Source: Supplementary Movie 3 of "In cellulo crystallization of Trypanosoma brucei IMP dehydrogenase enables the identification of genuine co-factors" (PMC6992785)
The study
The authors produce the enzyme IMP dehydrogenase (IMPDH) of the parasite Trypanosoma brucei in cultured Sf9 insect cells, using a recombinant baculovirus. The protein was already known to form micron-sized crystals inside these cells. They study the crystals by microscopy and use isolated crystals for X-ray structure work.

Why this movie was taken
It is part of the live-cell description of crystals in infected cells. Living Sf9 cells are filmed by differential interference contrast (DIC), in greyscale, with no fluorescent marker. There is one panel. If this is Movie 3, filming was done 6 days after infection. The printed clock runs from 00:00 h to 09:57 h over 200 frames, about 3 min apart. Scale bar 20 µm.

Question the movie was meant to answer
How do the crystals and the cells containing them behave over several hours, and does either change in shape, position or integrity?

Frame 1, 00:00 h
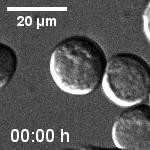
These are Sf9 insect cells turned into protein factories by a recombinant baculovirus. In this expression system, the virus takes over the nucleus, which typically swells, and strong late viral promoters commonly drive the foreign gene while the host cell is slowly dying. Here the product is trypanosome IMPDH, the enzyme that oxidises IMP to XMP on the way to guanine nucleotides. Once an assembling protein becomes concentrated enough, it can nucleate and add to an ordered lattice, so a crystal may grow until supply, space or the cell's survival runs out. The movie asks whether crystal and host stay stable over about ten hours.

At the start, the central cell is rounded and about 19 µm across, large for Sf9, which fits late infection with swelling. Its outline is smooth and unbroken and its contents still give strong refractive contrast, so the plasma membrane is probably intact. A broad, finely textured region fills much of the cell and may be the enlarged nucleus. Coarser granules and an oblique ridge crowd one side, probably cytoplasm and organelles pushed aside. The touching neighbour is also round and intact. No straight-edged, faceted body is clear in any cell; the ridge is too irregular to call a crystal, though one could lie out of focus or be too small to resolve.

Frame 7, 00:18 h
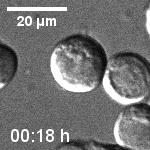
The infected cells hold their volume and membrane integrity over these 18 minutes, while their interior stays mobile. The central cell keeps its round, unbroken outline and roughly 19 µm width, with no sign of lysis or collapse. From about 00:12–00:15 a very faint, blurred wisp lies just outside its upper edge; it could be a surface fibre, a bleb or something attached, and is too weak to identify. In the granular zone, the oblique ridge shifts from frame to frame and now looks more like scattered clumps. A rigid lattice should keep its shape even while turning, so this favours organelles and cytoplasm over a crystal there. Small focus changes could contribute, and DIC alone cannot say whether the granules are driven by motors or simply jostle.

The finely textured region beside it persists, as expected if it is the swollen nucleus. The lower neighbour now shows a clearer band between a coarse cap and a smoother area, perhaps the same nucleus–cytoplasm arrangement brought into view as the cell shifts or rolls. No faceted body has appeared, so crystal growth cannot yet be judged.

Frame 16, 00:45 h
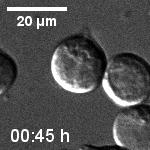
The central cell stays intact but is no longer quite spherical. Its upper edge, next to a faint wisp already visible at 00:18, is drawn into a small peak by 00:42, and the margin between peak and neighbour looks straighter at 00:45. A smooth, round cell needs a local force to form a point. The membrane and cortex may be pulled by a thin adhesion or retraction fibre, or pushed by actin or a stiff body inside. The wisp strengthens gradually at the same spot, which fits a fibre or the blurred, out-of-focus end of an IMPDH crystal equally well. No lattice edge can be followed to the peak.

In the granular zone, the oblique ridge is again a narrow, fairly straight line, so my earlier reading that it had dispersed was too strong. It could be the nuclear border, aligned organelles or an elongated crystal seen edge-on. Cell width barely changes and neither touching neighbour lyses; the thinner bright rims partly follow an overall dimming of the image.

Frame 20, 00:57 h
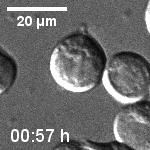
The central cell stays sealed and holds its volume, at about 18–19 µm wide, while the surface at its peak is drawn into a distinct projection. What was a faint wisp at 00:45 is a thin point by 00:51 and, by 00:57, a short knobbed stalk about 3 µm long. It stays at one place on the surface while it sharpens, as the membrane-covered end of a stiff IMPDH rod rising toward the focal plane would. Its soft, knobbed outline leaves a membrane tether, retraction fibre or small stalked bleb equally possible, so its nature is still open.

Inside, the oblique ridge loses its straightness again and becomes a bent, clumpy band, while a short hooked structure beside it persists. This bending weakens the edge-on crystal reading of the ridge and favours a nuclear border or organelles that the cytoplasm is rearranging. In the lower neighbour, the band beneath the coarse cap thickens into a curved strip, probably the same kind of boundary turning into view. Both neighbours remain intact, and no faceted lattice is visible yet.

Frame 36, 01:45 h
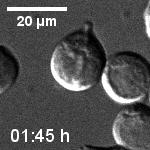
The central cell's surface is now under sustained, directed force. Its small stalk has become a blunt projection roughly 4 µm long and 2–3 µm wide, and from about 01:21 the shoulders beneath it draw gradually into a cone, making the cell pear-shaped. Width holds near 18 µm and the outline is unbroken, so the membrane and cortex are being tented rather than ruptured.

From 01:12 a faint, fairly straight band also persists through the finely textured region, pointing roughly toward the projection. An elongated IMPDH crystal pushing from within would explain both, and the persistence of the projection at one place fits this better than a passing bleb. Still, the band cannot be traced to the tip through the shifting granules, and a nuclear fold plus a fibre pulling from outside remains possible.

The touching neighbour shows a short, thin line near its edge by 01:30, too faint to identify. It and the lower neighbour stay intact, while the latter's curved strip breaks into patches, more like mobile cytoplasm than a lattice.

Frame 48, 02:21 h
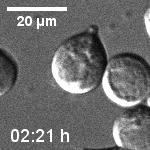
The central cell is still under steady tension and has settled into a teardrop. Its shoulders keep drawing up toward the projection while tip-to-base length stays near 23–24 µm and width near 18–19 µm, so the cell body is filling in around the stalk rather than being stretched further. Rounded, granular cytoplasm becomes clearer within this cone.

From about 01:57 to 02:15 the stalk looks straight and parallel-sided, with an edge continuing a short way into the cone, as a stiff rod tenting the membrane from inside would. Between 02:15 and 02:18 the stalk abruptly sinks by about 1.5–2 µm and looks rounder, and in the same 3-minute step a faint wisp appears outside the opposite pole. Two ends answering each other like this suggest one rigid body, probably an IMPDH crystal, that slips or tilts through the whole cell. A separate tether and bleb would have no reason to move together, although a focus change could exaggerate both. No continuous crystal is traced between them.

The touching neighbour's short line persists at about 5 µm without obvious bending, a possible crystal, though a fold is not excluded. No cell lyses.

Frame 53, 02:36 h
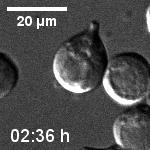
The central cell's membrane is still being lifted from one point. The projection recovers a stalk-like form by 02:27 and by 02:36 stands as a parallel-sided, nearly square-ended post about 2.5–3 µm wide. As it rises again the wisp at the opposite pole fades, then faintly returns by 02:33–02:36, continuing the seesaw expected of one rigid body. The cell lengthens slightly, from roughly 23 to 24 µm, while its width holds near 18 µm. A bleb or a tether under tension would tend to round off or thin, so this shape favours the end of a stiff IMPDH crystal covered by stretched membrane. Around 02:27–02:30 the post's flank seems to continue some 5–6 µm into the cone as a straight edge, but it blurs again, so the crystal's full length and any growth remain unproven.

Below the cone, the finely textured region gains a clearer curved border against the granular cytoplasm, supporting the view that the oblique ridge marks the nuclear edge. The touching neighbour's line persists but looks fuzzier. The cells show no sign of lysis.

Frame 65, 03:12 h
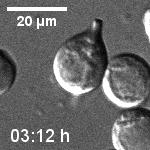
The central cell is being stretched along one axis, and its opposite pole now seems to be giving way too. Tip-to-base length rises from about 24 to 25 µm while width stays near 18 µm. The post keeps its squared end and roughly 3 µm width as the membrane beside it becomes more concave, as expected of membrane draped over a stiff rod. By 03:12 the base comes to a slight point above a faint wisp clearer since 03:06, much as a wisp preceded the first projection.

A pale stripe through the finely textured region lies roughly between these two points, so one long IMPDH crystal probably braces the cell from pole to pole. This makes a purely external pull less likely, although an adhesion fibre at the base remains possible and the rod is not traceable throughout. Slow elongation fits crystal growth, but also reorientation or membrane yielding.

The touching neighbour's 5 µm line persists, while the lower neighbour's granules keep rearranging. None of these cells visibly lyses.

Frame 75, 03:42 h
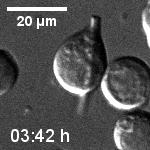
The central cell now looks impaled along its long axis by one stiff rod, almost certainly an IMPDH crystal. Its basal wisp resolves into a straight, roughly 2.5 µm wide projection reaching about 6 µm beyond the base, and at 03:36 both projections and a straight edge through the cell line up as one axis. At that moment cell and rod rock together: between 03:33 and 03:36 the rod turns by about 8°, the granular cytoplasm turns by the same amount, and both swing back by 03:39. The rod stays straight through this, so it is rigid and firmly held by its host, which rolls or is nudged as a unit.

The rod spans roughly 33 µm tip to tip, while cell width holds near 18 µm. Measuring only to the base at 03:12 missed the rod's lower part: that wisp was probably already its blurred end. Much of the apparent lengthening may therefore be the rod tilting into focus, although growth remains possible.

The membrane yields around the crystal without cell collapse, but whether it sheathes the lower end is unclear. The neighbours remain intact; the touching cell's line persists, and the lower cell's rearranging granules form an angular outline too ambiguous to call a crystal.

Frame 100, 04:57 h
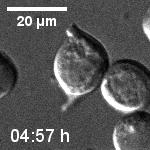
The rod bracing the central cell snaps, or is kinked at a pre-existing weak point, between 04:15 and 04:18. Until 04:15 its two projections and the internal edge stay within about 10° of a straight line, and the span reaches about 35–36 µm. One 3-minute interval later they form a bend of roughly 50°, both ends having jumped toward the same side, and the bend exceeds 70° by 04:27. The granular cytoplasm hardly turns during the jump, so the rod itself has failed rather than the cell rolling. A rod that only bowed under rising load should curve gradually, whereas this one shows no progressive bend beforehand. Stretched membrane and cortex probably loaded it and then pulled the freed halves together.

Extrapolated, the two straight arms, about 15 and 21 µm long, meet near the flank that touches the neighbour. Their sum is close to the unbroken length, as expected of one IMPDH crystal in two pieces, though the break itself is not resolved and the pieces may stay loosely joined. After the jump, closing slows: the tips are about 29 µm apart by 04:57.

The lower projection has a flared base continuous with the cell edge, favouring a membrane sheath. The cell keeps its width and outline, so breakage does not lyse it. The lower neighbour's angular outline dissolves into granules.

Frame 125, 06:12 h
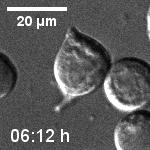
The central cell has settled into a lopsided kite around its broken rod, with little further folding. The tips stay about 28–29 µm apart, so after the fast collapse the halves have reached a near balance with the surrounding membrane and cytoplasm. Around the upper post, the concave side fills in by about 05:36 and becomes a nearly straight flank running to the tip. The membrane is probably drawn taut over a stiff end, with cytoplasm filling the tent, rather than the crystal retracting or dissolving. The lower projection swings outward slightly and keeps its length of roughly 5 µm, ending in a small knob that may be gathered membrane.

Inside the upper cone, paired oblique streaks run down from near the tip, clearly off the lower projection's axis. The opposite flank also sharpens into a blunt corner. Both fit two straight IMPDH fragments meeting at an angle near that flank, though the streaks could be folds and the neighbour's contact could pull on the flank. No junction is visible. Width is still 18–19 µm, and neither this cell nor its neighbours visibly lyse.

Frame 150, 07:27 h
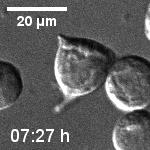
The central cell resumes folding its broken rod and also turns as a whole. From about 06:30 the tips creep together, from 28 µm to about 25 µm by 07:18, so the halt at 06:12 was only a pause. Membrane and cortical tension, probably, still draw the fragments shut.

The most conspicuous swing, between 07:21 and 07:24, is a different event. Both tips turn the same way and the granular cytoplasm turns with them by about 10°, while the tip separation stays near 25 µm. The lower projection moves as much as the upper, about 3–4 µm, so the whole cell with its crystal pieces has rolled or pivoted against its neighbour rather than one arm hinging. Smaller swings, as at 06:30–06:33, look similar.

The flank beside the neighbour sharpens into a third corner. The upper edge and the streaks beneath it run toward it, and the lower projection's axis points roughly there, as expected if the fragments' inner ends press on that flank. Adhesion to the neighbour could also pull out the corner, and no joint is visible.

The touching neighbour shows a straighter line, roughly 8 µm long, a crystal candidate, though a fold remains possible. No cell visibly lyses.

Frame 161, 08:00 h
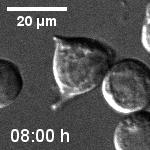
The central cell and its broken crystal keep rocking as a unit while the fragments close only slightly. By 07:39 both projections have turned together one way. Between 07:45 and 07:48 they swing back by about 8–9° in one step, with the granular cytoplasm turning by the same angle, and by 07:54 they are past where they began. The tips stay about 24–25 µm apart through most of this and end near 24 µm. Because cytoplasm and both arms turn together, this is rotation of the whole cell, perhaps as its contact with the neighbour slips, not folding of the crystal. It shows that the fragments are held firmly by their host, but not whether they are still joined.

From 07:48 a smooth, granule-poor web widens the base of the lower projection, fitting membrane tented over a stiff end with little room for organelles. The third corner sharpens to a point against the neighbour around 07:39–07:48, then blunts as their contact narrows, so adhesion probably helps to shape it.

The neighbour's line becomes a curved border following its rim, which weakens its crystal reading and favours a nuclear edge or fold. No cell visibly lyses.

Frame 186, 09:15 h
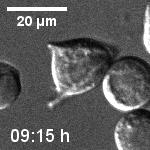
The central cell is still folding its broken crystal shut: the tips close from about 24 to 20–21 µm. Until about 09:03 the lower arm does most of the moving, swinging outward by some 3–4 µm while the upper tip nearly holds, which is true folding, unlike the earlier turns of the whole cell. By 09:15 both tips have shifted the same way around the cell by about 2–3 µm, another such turn, while also drawing closer. Because one arm can move without the other, the two IMPDH fragments meet at a yielding joint or are no longer joined. Cortical tension probably draws them together.

A faint oblique band roughly continues the lower arm toward the third corner, clearest around 09:03, which supports the arms meeting there, though it could be a nuclear edge. The flank between the tips flattens as membrane is stretched between them. The lower projection stays near 5–6 µm, so growth or dissolution is not evident.

The separate cell opposite the touching neighbour shows a straight internal edge from 08:12. Its outline is angular, but it has been so at intervals since early in the movie, so shape alone says little; a crystal or a nuclear border is possible. No visible cell lyses.

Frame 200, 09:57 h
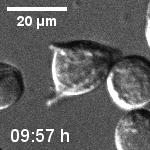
The central cell ends the movie alive-looking but reshaped by its broken crystal, still folding very slowly: the tips close by about 1 µm or less, to roughly 19 µm, as the lower tip swings outward by small, unsteady steps.

The third corner, blurred at first, becomes a distinct pointed lip over the neighbour, clearest from 09:54. The upper edge now runs about 24 µm from upper tip to lip, and the lower arm's axis points roughly there. The lip reaches beyond the cell contact, as membrane over a crystal end would, so adhesion is probably not its only cause. Two IMPDH fragments whose inner ends lie near this corner remain the best reading, although no junction is visible. The 24 µm edge is longer than the upper arm implied at the break, about 15 µm; the fragment may have grown, the membrane may extend beyond it, or part of the edge may belong to the other fragment.

The lower projection stays 5–6 µm, so growth or dissolution of its exposed part remains unproven. The separate cell's outline still varies between rounded and angular, which does not identify a crystal. Over ten hours the scaffold broke and deformed its host, yet no visible cell lysed.

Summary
A recombinant baculovirus turns Sf9 cells into producers of trypanosome IMPDH, which is known to crystallise inside them. The movie mainly shows a mechanical contest: a stiff rod, almost certainly an IMPDH crystal, pushes outward while membrane and cortex pull back, until the rod fails. The central cell starts round, about 19 µm wide, with no visible crystal. Its surface peaks by 00:42, carries a blunt projection at 01:45, and by 03:12 is a teardrop with a square-ended post. By 03:36 a second, opposite projection lines up with it, and one straight rod spans about 33 µm, reaching 35–36 µm at 04:15. Between 04:15 and 04:18 the rod suddenly kinks by some 40°, both ends jumping to the same side. The two arms then fold together, quickly at first and later slowly, from about 29 µm between tips at 04:57 to 25 µm at 07:27 and 19 µm at 09:57, while a third corner forms over the neighbour. The whole cell also rocks by 8–10° several times, carrying its crystal with it. It keeps its outline and refractive contrast throughout, and its neighbours stay mostly round.

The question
The movie answers most of this. The host clearly changes shape, from sphere (00:00) to teardrop (03:12) to three-pointed body (07:27, 09:57), without visible lysis. The crystal changes position in two ways: it turns with the rocking cell (03:36, 07:24, 07:48), and after 04:18 its arms also move relative to each other. Its integrity is lost at 04:15–04:18: the change takes one 3-minute frame, follows no progressive bending, and happens while the cytoplasm hardly turns, which fits fracture better than elastic bowing or two crystals drifting. A companion movie from the same study shows a larger rod snapping just as abruptly inside its cell. The break surface is not resolved here, so a joint between already separate crystals is not fully excluded. The lower projection stays 5–6 µm from 06:12, so its exposed part shows no obvious dissolution. Growth is unproven, because tilting into focus can mimic it. The study also reports slow rotation about the crystal's long axis; the smooth rod in these frames gives no facet by which I could confirm that. This rests on one cell.

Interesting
First, a span of about 33 µm emerges from a 19 µm sphere within four hours. Intracellular crystals can exceed the cell's diameter several-fold [PMC10894269], so growth is plausible, but the rod may also have turned from lying along the optical axis. The seesaw at 02:15–02:18, when one end sinks as the other appears, shows that repositioning contributes. Time-lapse z-stacks with a fluorescent IMPDH tracer that joins the lattice would separate these.

Second, why did the rod break there and then? Membrane and cortical tension on a long, slender crystal is likely, with moderate confidence. The authors report breakage at regions of apparent degradation, so a weakened zone may set the place, but I see none in these frames. The arms extrapolate to about 15 and 21 µm, meeting near the flank that touches the neighbour. Relaxing the cortex with latrunculin or blebbistatin should delay breakage and slow the later folding; isolating the pieces would show whether their ends match.

Third, the cell survives hours of tenting and the break itself, and the flared base and knobbed tip of the lower projection suggest a membrane sleeve. I am fairly confident the cell does not burst, less so that the crystal is fully covered. A membrane dye with an impermeant DNA dye would test both coverage and leakage, and whether membrane reserves or added membrane supply the extra surface.

